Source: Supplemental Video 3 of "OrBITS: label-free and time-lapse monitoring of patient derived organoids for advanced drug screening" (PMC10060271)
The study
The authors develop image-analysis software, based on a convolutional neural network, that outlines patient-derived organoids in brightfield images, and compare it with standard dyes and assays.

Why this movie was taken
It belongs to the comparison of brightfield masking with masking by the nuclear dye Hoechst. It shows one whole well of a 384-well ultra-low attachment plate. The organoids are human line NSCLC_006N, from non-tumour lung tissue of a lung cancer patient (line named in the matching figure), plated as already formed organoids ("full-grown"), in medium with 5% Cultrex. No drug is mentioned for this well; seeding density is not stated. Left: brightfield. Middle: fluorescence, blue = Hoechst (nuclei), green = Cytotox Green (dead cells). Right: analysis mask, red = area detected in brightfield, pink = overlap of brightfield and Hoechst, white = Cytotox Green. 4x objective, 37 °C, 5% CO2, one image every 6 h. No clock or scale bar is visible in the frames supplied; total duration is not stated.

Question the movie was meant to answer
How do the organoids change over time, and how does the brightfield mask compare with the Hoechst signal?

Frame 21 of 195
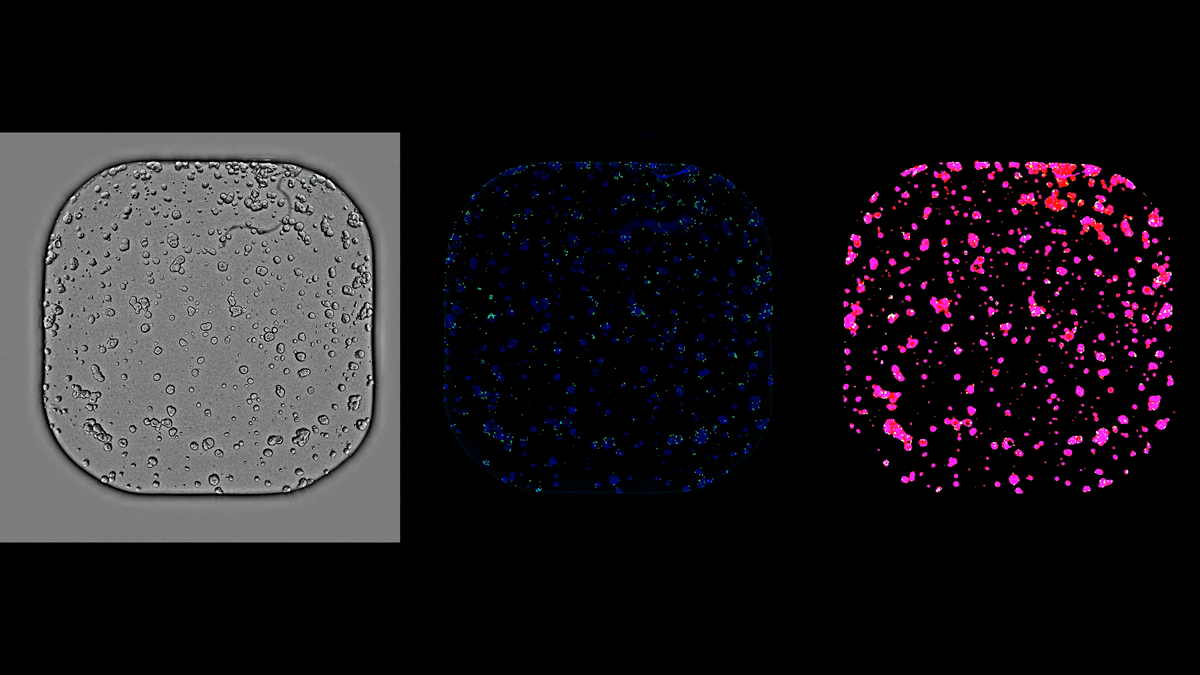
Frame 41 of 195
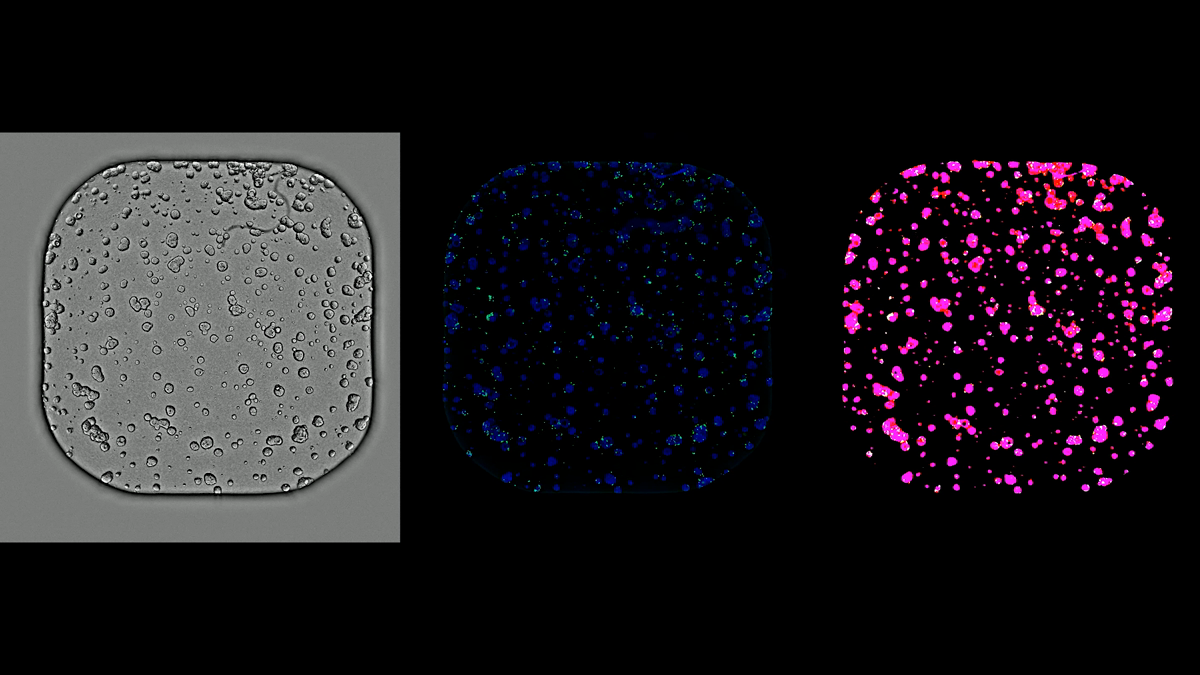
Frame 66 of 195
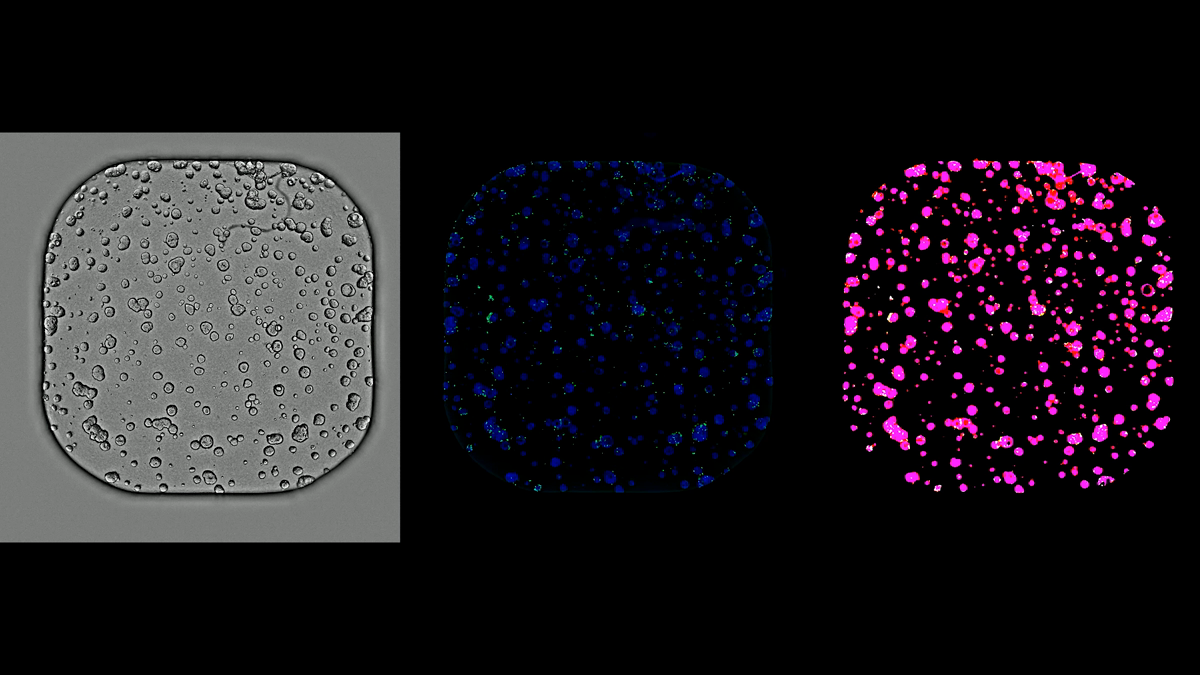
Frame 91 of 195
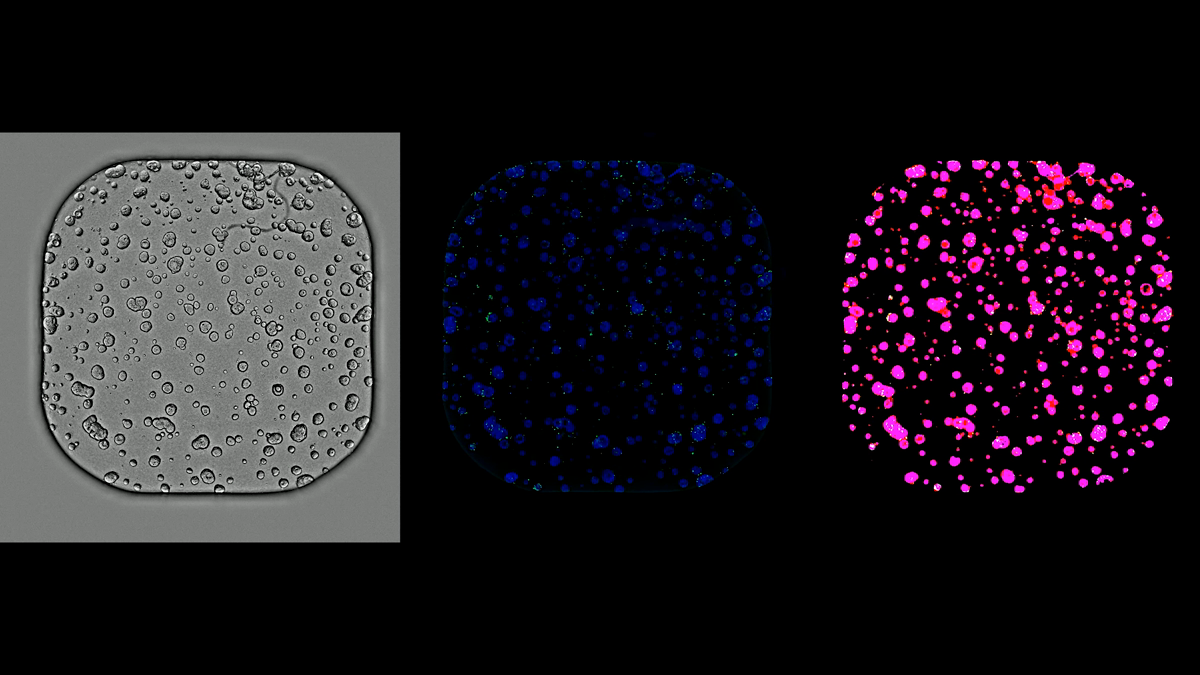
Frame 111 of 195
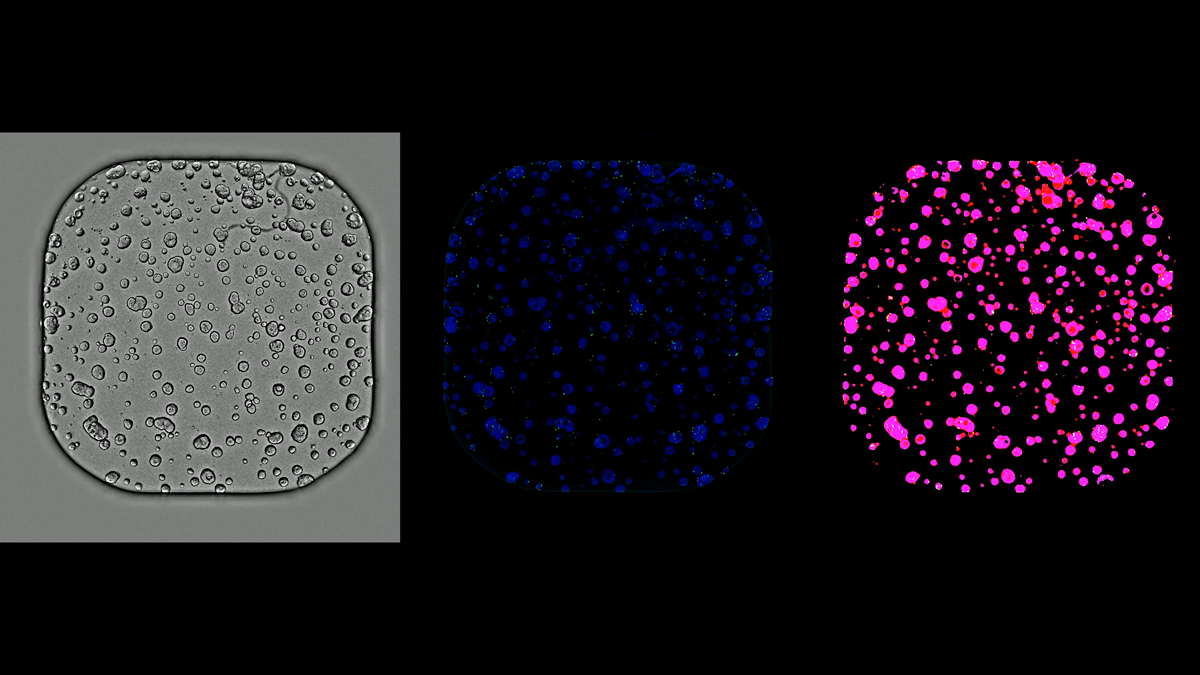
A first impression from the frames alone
A Hoechst-poor centre may predict hollowing days in advance. In the masks, one small organoid has an unstained centre inside a stained rim from about frame 17, and another from about frames 28 to 50. Both keep it and later become larger rings. Persistence at the same place argues against random thresholding. By contrast, the upper member of the upper middle pair looks filled early and hollows late. This suggests two routes: a small lumen present at plating or soon after, and later conversion of a filled organoid. Early slow dye penetration could mimic the first sign, so the prediction rests on centres that stay unstained after neighbours fill.

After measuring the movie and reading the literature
Early hollow lung organoids mostly stay hollow
In one well of human lung organoids, all 6 fully tracked organoids with a nucleus-poor centre on days 2-3 were hollow rings a week later, but 13 of the 19 final rings had been scored filled on days 2-3, so the early sign mostly marks cavities that already existed and misses the majority.

What could not be tested comes first. There is one usable well, no lumen marker, no blind human scoring, and the other Hoechst movies opened have saturated blue. The cut-offs were set on the same data.

The first reader saw two small organoids with an unstained centre and a Hoechst rim, and proposed that this predicts hollowing and that there are two routes. The observation is real in the raw blue channel. One organoid keeps a centre at about a fifth to two fifths of its rim from f6 to f155. The other is hollow from about f11, nearly refills at f91-95 and then opens. The filled member of the upper pair becomes a ring around f131.

Across 99 completely tracked organoids, 6 of 6 with a low centre at f41-70 end as rings, against 13 of 93 others. Without the two that caught the reader's eye it is 4 of 4, but under the strictest final cut it falls to 1 of 4 and is not significant. Size and brightness do not explain the link, nor does a focus change. Readings before about f40 are unreliable: low centres are common then and fade while dye loads.

Tracking loses organoids. Ten of 34 final rings could not be followed to f41. Looking at lost objects by eye, four clear early rings stayed rings, while one pair of apparent rings merged into a body that later read as filled. 'Always' would therefore be too strong.

The biology is closer to persistence than prediction. The six were already hollow-looking; two of them barely changed. Thirteen of 19 final rings were scored filled early, and among early-filled organoids the ratio says little about which will open (AUC about 0.6). Growth is not reliably predicted either: one of the six grew less than most size-matched neighbours and another was near average.

Two starting states are seen; two mechanisms are not. One supposedly late ring had an off-centre cavity early, so a continuum of opening times fits as well. Fluid entry and central cell death were not measured.

The paper calls this line cystic, says Hoechst shows only the edge of cystic organoids, fills the holes before measuring, and shows open and filled spheres side by side. Its Figs 1-2 plot wells, not individual hollowing. The nearest published result is the correlation of initial and final lumen area in pancreas organoids; lumens present at the start and lumens nucleating later are also described. What is left is a small per-organoid count in a lung line. Unsaturated, higher-magnification imaging of replicate wells, scored blind, would settle it.

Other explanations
1. Slow dye penetration: in a fixed cohort of 103 the fraction with C/R <0.85 falls from 0.26 (f6) to 0.06 (f66) as the well loads. It fits many low readings before about f40, not the six that remain low to the end (about 5% for them). Organoid formation could cause the same fall, so the cause of early lows is untested.
2. Mask threshold or general dimness: both named organoids are dim, which helps turn them red in the mask, but the raw ratio is low and brightness adjustment leaves the correlation (0.32-0.39). Not the sole cause.
3. Focus or stage shift: jumps at f116-136, but brightfield sharpness has no step and stay-filled organoids barely change. Unlikely.
4. Resolution and blurred colour: objects are about 7-8 px across; small or off-centre cavities are missed. Likely contributes to apparent late conversion.
5. Central cell death in late cases: not measured; cannot be excluded.

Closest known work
PMC7903752 (opened), nearest: initial and final projected luminal areas correlate in mouse pancreas organoids (R2 0.74), and time to a lumen depends on initial cluster size. Same: early lumen state carries through. Differs: tissue, and lumen area rather than dye centre. 
PMC11269295 (opened): separates lumens already swelling at recording start from later nucleating ones, with overlapping swelling rates. Same: both starting states. Differs: mouse pancreatic cancer, branched. 
PMC7349680 (opened): human nasal organoids, lumen formation tracks CFTR function, no per-organoid forecast in passages read. 
PMC10060271: source, opened. 
Left as new: only the per-organoid count in this lung line.

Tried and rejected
Off-centre dip score: keeps a correlation (0.39-0.49 with final C/R) but 33 of 47 flagged organoids are not hollow by C/R. Early window f11-25: non-specific. Mean brightness as the predictor: no. Area gain as outcome: inconsistent and absent in clean tracks. Stricter final cut 0.4 without the named pair: not significant. Replication in SM1/SM2: saturated. Cut-offs were chosen on the same data; p values are from one well and ignore that. The mean over f41-70 and the final window were not scored blind. Correction to my first draft: not all six deepen.

